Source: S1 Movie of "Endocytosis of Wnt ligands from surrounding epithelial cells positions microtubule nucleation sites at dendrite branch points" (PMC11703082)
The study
The authors use living Drosophila larvae to ask whether cells surrounding a sensory neuron influence microtubules inside its dendrites. They alter Wnt ligands in skin (epidermal) cells with one expression system (Gal4-UAS) and image reporters in the neuron with a second, independent one (QF-QUAS).

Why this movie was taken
It compares uninjured ddaE neurons, a class I dendritic arborization neuron, in two larvae, side by side. Left: skin cells express a control RNAi (against γTub37C, a maternal tubulin not expressed in neurons). Right: skin cells overexpress wntD, a Wnt ligand (OE). Skin driver: A58-Gal4. In both, the neuron expresses EB1-GFP (TMC-QF driver), which binds growing microtubule ends and can appear as small moving spots (comets). The display appears to be inverted greyscale, so stronger signal is darker. One frame per second for 5 min; printed clock 0 to 299 s. Scale bar 5 µm.

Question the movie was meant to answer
How does EB1-GFP behave in the dendrites over time, and does it differ between the two skin-cell conditions?

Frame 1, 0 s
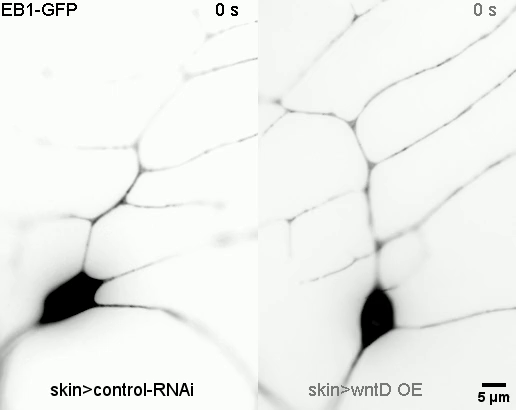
Each ddaE neuron lies beneath the larval skin and spreads a comb-like dendrite arbor along it, with a main trunk giving off side branches. Microtubules inside serve as tracks for transport and as structural support. In other work on these neurons, most dendritic microtubules point their plus ends toward the cell body, and new ones are nucleated locally, partly at branch points, where Wnt-pathway proteins help recruit the nucleation machinery. This experiment asks whether Wnt ligand made by the skin can tune that activity from outside: EB1-GFP binds growing plus ends, so comet number reports how many microtubules are growing, and comet direction reports their polarity.

Both neurons are uninjured, with continuous trunks and side branches. Unbound EB1-GFP probably accounts for much of the signal, filling the cell body most heavily because it is thickest, and pooling in the widened, triangular branch points. Small denser spots along several side branches in both cells are candidate comets, but one frame cannot separate growing ends from local swellings or show direction. The wntD neuron has more branches in sharp focus, while parts of the control arbor blur out of the focal plane, so spot counts cannot yet be compared fairly. The thick process leaving each cell body opposite the trunk is probably the axon.

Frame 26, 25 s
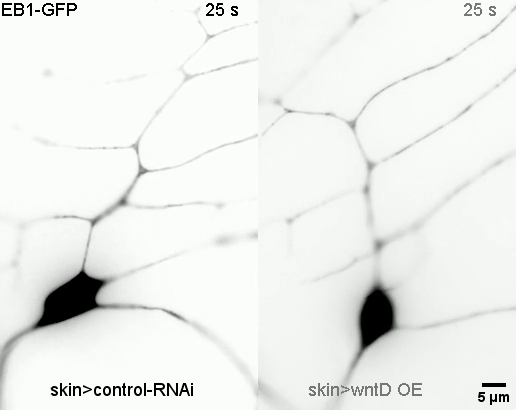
Microtubules are growing inside both arbors, and the ends that can be followed head toward the cell body. In the control neuron, an EB1-GFP comet on the trunk between the first and second branch points advances about 2 µm inward by 25 s. Another closes on the second branch point from its outer side, and one on that branch point's side branch moves about 1 µm inward. In the wntD neuron, two comets on the uppermost long branch advance 2 to 2.5 µm inward and one on the second long branch nearly 2 µm. These speeds, about 0.04 to 0.10 µm/s, fit microtubule growth. Plus ends therefore point mainly inward, as in other fly larval dendrites, where 53 of 55 EB1-GFP dots moved toward the cell body (PMC1868948).

The scaffold itself is stable: trunks, branch points and cell bodies hold their positions. In the control neuron, far trunk segments and side branches sharpen together between 17 and 21 s while the middle of the trunk softens. That is a focus change, and it shows that the sparse look of the control arbor at the start was largely optical. Too few comets have passed to compare their number between the two neurons.

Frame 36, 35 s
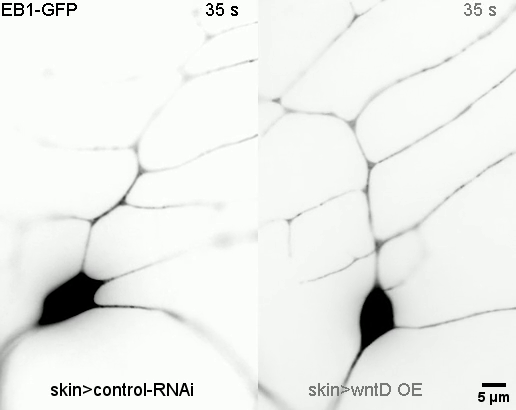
Microtubule ends keep growing inward in both neurons while the plane of focus shifts around them. The control neuron's comet on the side branch from the second branch point advances about 1 µm toward the trunk, and the trunk comet inside that branch point about 0.7 µm. The wntD neuron's two comets on the uppermost long branch and one on the lowest long branch each advance 1 to 1.4 µm inward, so growth continues at about 0.1 µm/s. A first possible exception is an end on the upper of the wntD neuron's two shorter branches, on the opposite side of the trunk: it moves roughly 0.8 µm away from the cell body, too little yet to be sure.

Both arbors keep their shape. The control neuron's far trunk and upper branch points fade together over these 10 s, while its middle trunk and the process leaving the side of the cell body sharpen, probably because the body wall shifts slightly. A simultaneous change across whole segments does not fit microtubule growth, which advances as separate spots. The greater number of spotted branches in sharp focus in the wntD neuron is not yet evidence of more growing microtubules.

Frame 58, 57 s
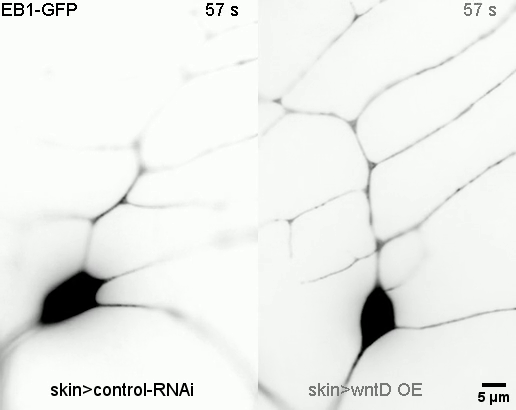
A growing microtubule end probably stalls at the control neuron's second branch point. A compact EB1-GFP density sits on the outer shoulder of that junction, where an end had been heading during the first 18 s, and it shifts by no more than about 0.3 µm from 35 to 57 s. It weakens from about 50 s while the adjoining trunk stays fairly sharp, as expected if growth stops and EB1-GFP falls off. The trunk was blurred from about 18 to 28 s, so that it is the same end is likely but not certain.

Elsewhere ends keep moving. The control's outermost side branch carries one about 2 µm inward. The wntD neuron's comets on all three long branches advance about 2 to 3 µm inward, at roughly 0.1 µm/s, and another leaves its uppermost branch point along the trunk toward the cell body. The end on its upper shorter branch advances a further 1.3 µm outward, so at least one microtubule there points plus-end-out. Densities along the process leaving the side of the control cell body show no net movement. Both arbors hold their shape, and each drifts partly out of focus, so comet numbers cannot be compared fairly yet.

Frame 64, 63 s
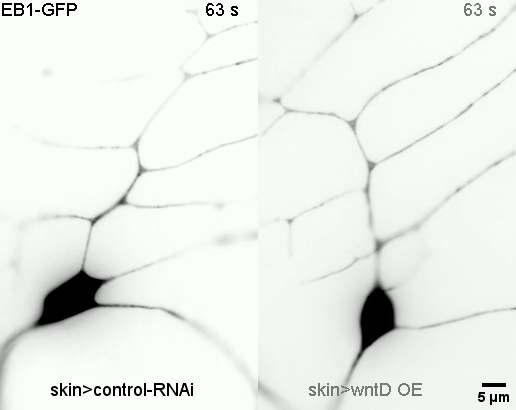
Over these 6 s growing ends advance only about 0.4 to 0.8 µm, but those already being followed keep their direction. In the control neuron, the end on the outermost side branch moves about 0.8 µm closer to the trunk. In the wntD neuron, ends on the uppermost and lowest long branches and two on the trunk move 0.4 to 0.7 µm inward, while the end on the upper shorter branch moves about 0.4 µm outward. The density on the wntD lowest long branch looks weaker mainly because that branch softens, so it has not been lost.

The control neuron now shows nearly its whole arbor, and several of its side branches carry EB1-GFP comets too. Its trunk next to the cell body softens at 58 to 59 s, then sharpens from 60 s together with the side branches and far branch points. Simultaneous recovery over about 15 to 20 µm of trunk is far too fast for microtubule growth or dendrite extension, so it is refocusing, probably from a slight movement of the body wall. Microtubules grow in both neurons, mostly inward, and no wntD difference stands out.

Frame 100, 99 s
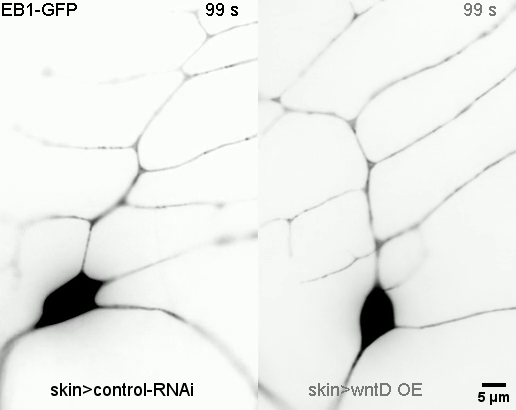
A growing microtubule end crosses the control neuron's first branch point toward the cell body. Its compact EB1-GFP density lies about 1 µm outside the junction at 72 s, in it at 81 to 87 s, and about 1 µm inside by 99 s, a steady advance of roughly 0.07 µm/s. A second end appears at the inner edge of the third branch point at 79 to 80 s, where none was seen seconds before, and grows more than 2 µm inward by 99 s. It may have been nucleated at the junction, which fits other work in which new comets start at branch points (PMC7067398), although an unseen end could have passed through.

The wntD neuron's trunk is equally active. Three ends travel about 2.5 to 4 µm toward the cell body, at around 0.1 µm/s. Inward growth dominates in both neurons, but not everywhere: the end on the upper shorter wntD branch advances another 2 µm outward, one on the far wntD trunk also moves outward, and a faint one beyond the control's fourth branch point drifts slowly outward. Both arbors stay intact while parts blur and recover.

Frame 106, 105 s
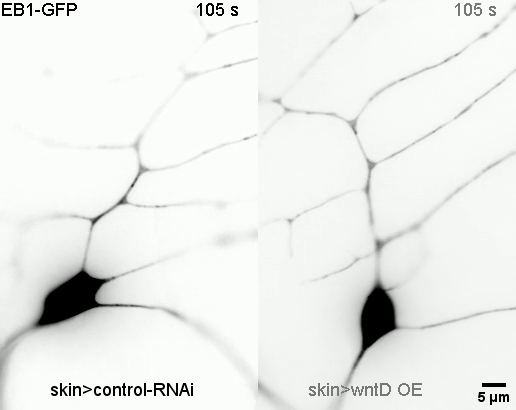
The control neuron has at least one microtubule growing inward between its third and second branch points. The EB1-GFP density there, already visible at 99 s, advances about 0.8 µm toward the cell body by 105 s. It looks more compact from 102 s because that trunk and the two processes leaving the side of the cell body sharpen while the far trunk and outer branch points fade. The end that crossed the first branch point continues about 0.3 µm farther into the short trunk, even as that segment softens.

The wntD neuron's ends also creep forward. Those on the trunk and the three long branches advance about 0.3 to 0.6 µm inward. On its upper shorter branch, the outward-growing end and a second end coming in from the branch tip approach each other, so microtubules of both polarities share that branch. In other work about 10% of comets in the main ddaE trunk move outward (PMC7067398), so a few such ends are expected without any manipulation. Six seconds adds no readable wntD effect on comet number.

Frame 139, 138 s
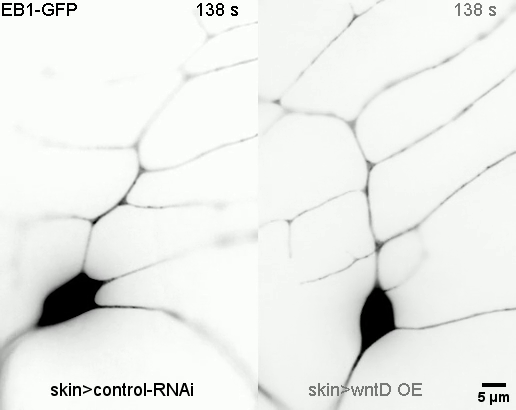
A second microtubule end enters the control neuron's first branch point after the earlier one has grown on toward the cell body. Its EB1-GFP density appears just outside the junction at about 120 s and moves roughly 1.3 µm inward by 138 s, strengthening as the outer trunk comes into focus. The first end, by contrast, lay about 2 µm inside the junction by 124 s. Successive ends using the same junction explain this better than a lasting pool of EB1-GFP. A slower end between the second and third branch points, still faintly visible at 138 s, moves only about 0.5 µm, and others advance inward along the control's side branches.

In the wntD neuron, ends on all three long branches move about 2 to 3 µm inward at about 0.08 to 0.09 µm/s, and one on the trunk moves more than 3 µm. A new end emerges at about 120 s from the branch point of the second long branch and grows toward the cell body. The lower arbor comes and goes with focus, but inward growth dominates in both neurons.

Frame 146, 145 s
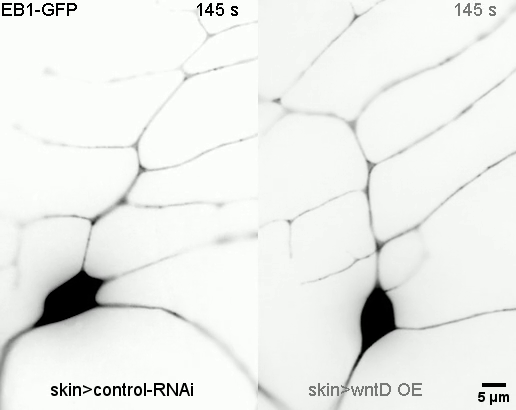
Microtubule ends keep growing through another shift in focus, probably as the control's body wall moves in depth. From about 142 s its far trunk, outer branch points and the side branches opposite sharpen together, while the trunk beyond the first branch point and the bases of both processes leaving the side of the cell body soften. This neuron spans more depth than one focal plane, and no branch has grown.

The end in the first branch point advances about 0.4 µm farther in and now lies on the junction's cell-body side, so its fading reflects focus rather than lost growth. An end on the outermost side branch moves a similar distance inward. The short trunk between cell body and first branch point shows small EB1-GFP densities from 142 s, and a denser spot appears where the lower process bends away from the cell body. Because these emerge with focus, they were probably there already.

The wntD neuron's ends on its long branches and trunk advance about 0.6 to 0.8 µm inward, close to 0.1 µm/s. Growth is thus inward in both, and no difference in comet number is obvious over so short a time.

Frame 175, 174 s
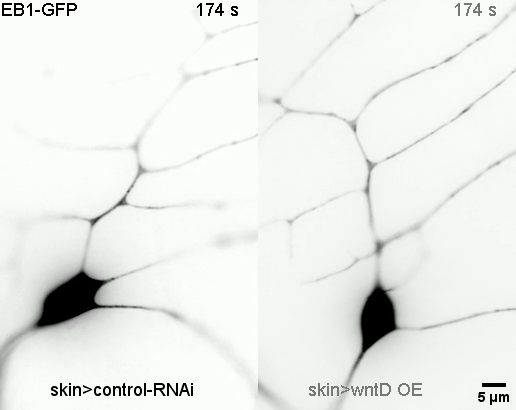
A new microtubule end appears at the wntD neuron's uppermost branch point. A small EB1-GFP density arises inside the junction at 169 to 170 s, absent at 167 s in similar focus, and by 174 s has begun to move along the trunk toward the cell body. Nucleation within the junction would explain this, though an end too faint to see could have entered it. In the control neuron, the end in the first branch point leaves on the cell-body side, about 1.4 µm inside it by 164 s, and two slower ends creep inward between the second and third branch points from about 165 s.

The wntD neuron's upper two long branches each keep a density in the same place, which suggests a local swelling. Comets do not stop there permanently: one on the uppermost branch, already past its density, advances 2 µm inward, and one on the second branch grows about 1.5 µm into its density from the outer side. Ends on a control side branch opposite the comb and on the wntD upper shorter branch move about 1 µm outward. Both arbors stay intact, and inward growth remains the rule.

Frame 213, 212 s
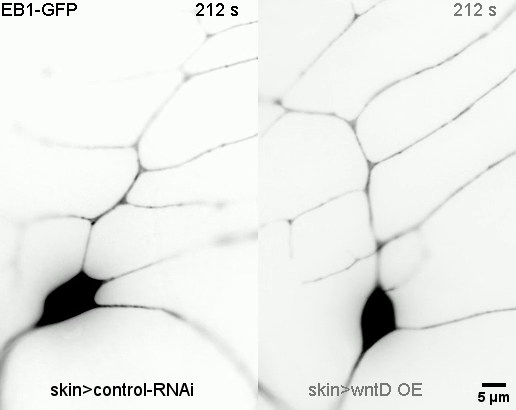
The control neuron's third branch point sends out another growing end toward the cell body. An EB1-GFP density becomes distinct at the junction at about 190 s and moves nearly 2 µm inward along the trunk by 212 s, accelerating as it leaves. A compact density also stands at the first branch point from 206 s, just as the adjoining trunk, blurred from 180 to 199 s, refocuses. It lies on the junction's cell-body side at 212 s, having shifted about 0.3 µm inward. In contrast, an end on the side branch leaving that junction grows about 2 µm outward, so this branch holds at least one plus-end-out microtubule.

The wntD neuron's ends travel farther in the same time: about 3 µm inward from the uppermost branch point, and 2.5 to 3.5 µm inward on its upper two long branches, at 0.07 to 0.1 µm/s. Its lower arbor sharpens while the upper branch blurs around 193 to 199 s, then recovers. A stationary density persists on the second long branch, as expected of a swelling. Inward growth dominates both arbors.

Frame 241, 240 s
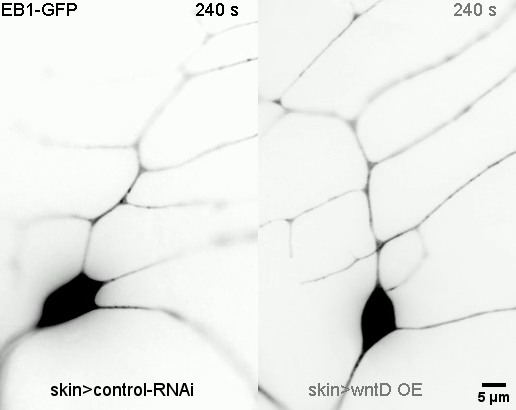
One microtubule end now grows along the control trunk in plain view. The EB1-GFP comet that left the third branch point advances 3 µm inward in 28 s, about 0.1 µm/s, and is the outer of the two compact densities near the second branch point at 240 s. The inner one, in that junction, is a slower end that arrived along the same trunk, moving nearly 2 µm in this interval. Neither needs local nucleation to explain it.

The density at the first branch point fades by 226 s, but a fainter track continues about 1.5 µm along the short trunk toward the cell body by 240 s. The end therefore probably moved on, its signal weakened partly because that trunk is softer, rather than finishing growth in the junction. On the side branch from that junction, another end moves a further 1 µm outward.

In the wntD neuron, ends on the uppermost and lowest long branches advance 2 to 3 µm inward, and one on the trunk about 1 µm. The lower arbor blurs around 221 to 226 s and then sharpens as the upper branches blur. The second long branch keeps its fixed density, supporting a swelling.

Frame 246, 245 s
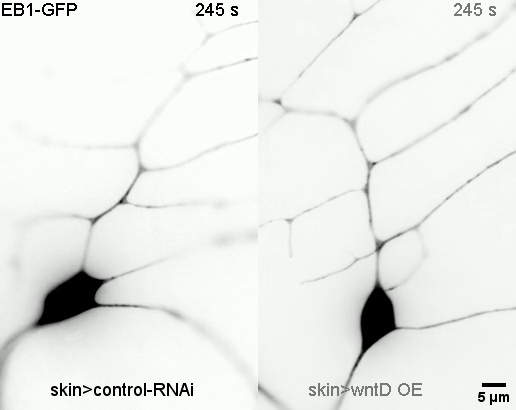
The control neuron's growing end keeps advancing on the second branch point, although its signal dims. The EB1-GFP comet on the trunk just beyond that junction is faint and drawn out at 245 s, but it lies about 0.7 µm closer to the cell body than at 240 s, on the same 0.1 to 0.14 µm/s course. Growth has therefore not ended; less EB1-GFP at the tip for a moment, or a slight focus shift, could explain the dimming. The density in the branch point itself hardly moves and is probably the slower end, now paused there. The two ends remain separate.

The lower process leaving the control cell body keeps a row of small densities with no readable net movement. In the wntD neuron, ends on the uppermost and lowest long branches advance about 0.6 to 0.8 µm inward, much the same speed, while the fixed density on the second long branch stays put. Five seconds is enough to see that growth continues inward in both neurons, but too short to compare comet numbers.

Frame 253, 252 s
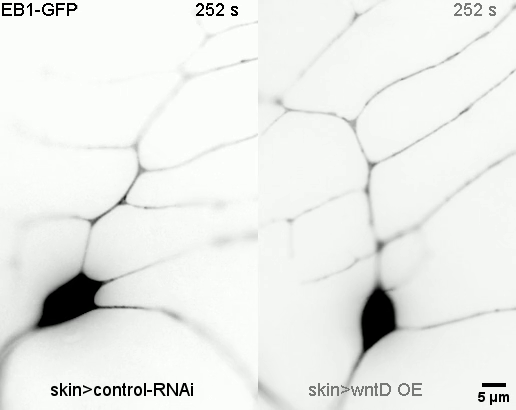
The control neuron's inward-growing end reaches the outer shoulder of the second branch point. Its EB1-GFP comet, faint at 245 s, is compact again by 248 s and advances about 0.9 µm by 252 s, a journey of more than 6 µm from the third branch point since about 190 s. The end that arrived earlier stays in the junction, shifting only about 0.3 µm, so it has paused or nearly so. Two microtubules thus enter one junction in succession.

The wntD neuron's body wall probably shifts in depth between 248 and 250 s: its uppermost long branch sharpens along its whole length while the lower arbor, including the lowest branch point, softens. No dendrite has grown. The sharpened branch shows comets that advance about 0.7 to 0.8 µm inward in these 7 s, so they are growing ends and not swellings. The second long branch keeps its fixed density through the refocus, which does fit a swelling or stable pool. The row of densities along the control's lower process shows no readable net movement.

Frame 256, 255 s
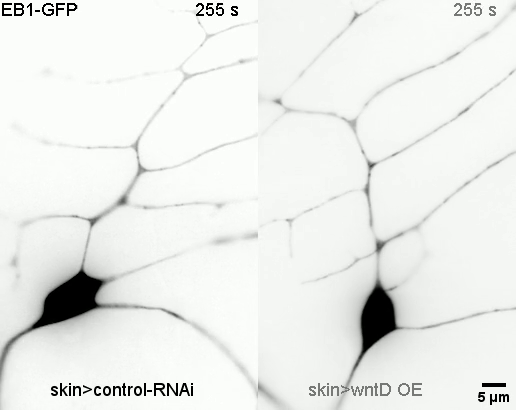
The control neuron's body wall probably shifts in depth again, so most of what changes in these 3 s is focus. Its far trunk, outer branches and probable axon sharpen together, while the trunk between its first and second branch points softens. A growing end advances only about 0.3 µm in that time, and the end entering the second branch point does just that before it blurs. No dendrite has grown.

Two side branches of the control neuron show compact EB1-GFP densities that continue earlier tracks. One, about 3 µm out from the first branch point, has been growing outward along that branch since about 175 s. The other, nearer the base of the branch leaving the second branch point, has been creeping inward since about 203 s at only 0.03 µm/s. Microtubules in neighbouring branches can thus grow in opposite directions.

The wntD neuron's lower arbor sharpens as its uppermost long branch softens, and its second long branch keeps its fixed density, still best explained by a swelling or pool. No wntD difference can be read in so short a time.

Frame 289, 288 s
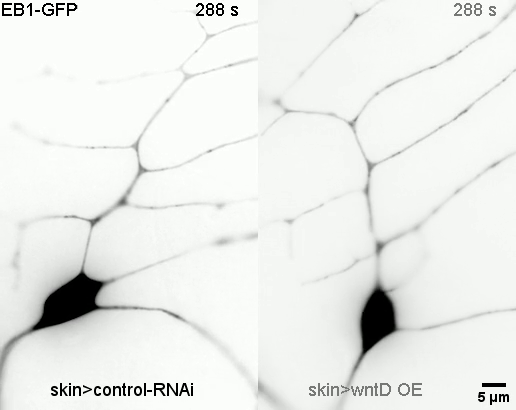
Microtubules keep growing in both neurons through the wntD neuron's largest shift in depth. In the control neuron, the end on the side branch from the first branch point grows about 2 µm outward in 33 s, so it is a moving tip and not a pool. On the side branch from the third branch point the EB1-GFP comet creeps about 1 µm inward, slowing to roughly 0.03 µm/s, and on the outermost side branch one advances about 2.5 µm inward. On the far trunk two ends grow toward each other, one 1.6 µm outward and one about 1 µm inward by 275 s, so that stretch holds microtubules of both polarities.

The wntD neuron's lower arbor is sharp at about 256 to 266 s, softens by 272 s, blurs with the whole neuron at 282 s, and most returns unchanged by 288 s. Across that gap two comets on the uppermost long branch still resume 3 to 4 µm nearer the trunk, at about 0.1 µm/s, and an end on the upper shorter branch advances over 2 µm inward. The fixed density on the second long branch returns in place, as expected of a swelling.

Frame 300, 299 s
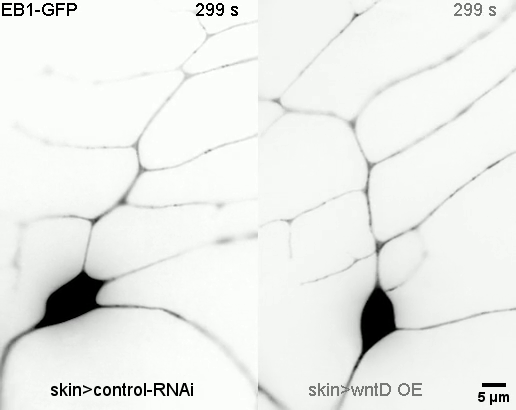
Growing ends persist to the last frame. In the control neuron, the comet on the side branch from the third branch point moves about 1 µm inward in 11 s, as a growing end should, and the one on the outermost side branch advances nearly as far. The far-trunk end drifts outward by about 0.4 µm and fades but remains faintly visible at 299 s. The end on the side branch from the first branch point adds about 0.7 µm outward. In the wntD neuron, an end on the upper shorter branch moves about 0.7 µm inward. Its lower trunk, lowest branch point and probable axon sharpen by 292 s, revealing small EB1-GFP densities; because they emerge with focus, they do not show new nucleation.

Over five minutes both arbors stayed stable while microtubules grew throughout them. About nine in ten comets moved toward the cell body in each neuron, at roughly 0.03 to 0.1 µm/s, so wntD expression in the skin did not visibly disturb polarity here. Comets were about equally dense on the two trunks and perhaps a third denser on the wntD side branches in focus. With one neuron per condition, that is a hint and not an effect.

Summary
Each ddaE neuron maintains a stable dendrite arbor beneath the skin while microtubules inside it keep growing. EB1-GFP binds their growing plus ends, and unbound protein probably fills the cell body and wide branch points. Both arbors keep their trunks, branches and junctions from 0 to 299 s. Whole segments sharpen and blur together because focus shifts, probably as the body wall moves in depth: the control's far trunk sharpens by 63 s and 145 s, and the whole wntD neuron blurs at 282 s.

Against this, EB1-GFP comets travel through both arbors, mostly toward the cell body. In the control neuron, one crosses the first branch point at 72 to 99 s and others follow. Another leaves the third branch point at about 190 s and grows more than 6 µm to the second by 252 s, dimming briefly at 245 s. In the wntD neuron, comets run inward along the long branches and trunk for up to 10 µm or more.

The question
EB1-GFP forms moving comets, at about 0.03 to 0.1 µm/s. Of the track segments followed automatically through the full frame series, 29 of 32 in the control and 69 of 76 in the wntD neuron moved toward the cell body, about 90% in both. This matches the roughly 10% of outward comets reported for control ddaE dendrites (PMC7067398), so polarity shows no visible wntD effect. Exceptions include a control side branch off the first junction, where ends grow outward, and a shorter wntD branch with both directions.

Raw counts favour the wntD neuron because more of its dendrite is in view and in focus, and a comet interrupted by blur can be counted twice. Per micrometre of dendrite in focus, comets at any moment are about equally frequent on the two trunks and about 30% more frequent on the wntD side branches. Median speed is also slightly higher there (0.06 against 0.05 µm/s). With one neuron per condition these are hints; comet counts across many larvae are needed.

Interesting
1. New comets repeatedly appear at branch points: the control's third at 79 to 80 s and again at about 190 s, and the wntD uppermost at 169 to 170 s. Microtubules may be nucleated there, as in other work where comets start from Wnt-protein endosomes at junctions (PMC7067398). Confidence is moderate, because an end hidden in the junction's bright pool could simply pass through. Imaging EB1 with a γ-tubulin or Rab5 marker in both genotypes would test this.

2. The wntD neuron's second long branch keeps a fixed density throughout, while comets grow into and past it. It may be a swelling, perhaps around an organelle. I am fairly sure it is stationary, but its identity is a guess. Membrane, mitochondrial and Golgi markers would test it.

3. A fine process from the wntD cell body curves out and seems to meet the lowest long side branch, forming a loop (clearest at 245 and 299 s). The two may touch, which would be unusual because sister dendrites normally avoid each other, or may cross at different depths. Confidence in contact is low, and one neuron cannot link it to wntD. Three-dimensional membrane imaging, with loop counts in both genotypes, would test this.

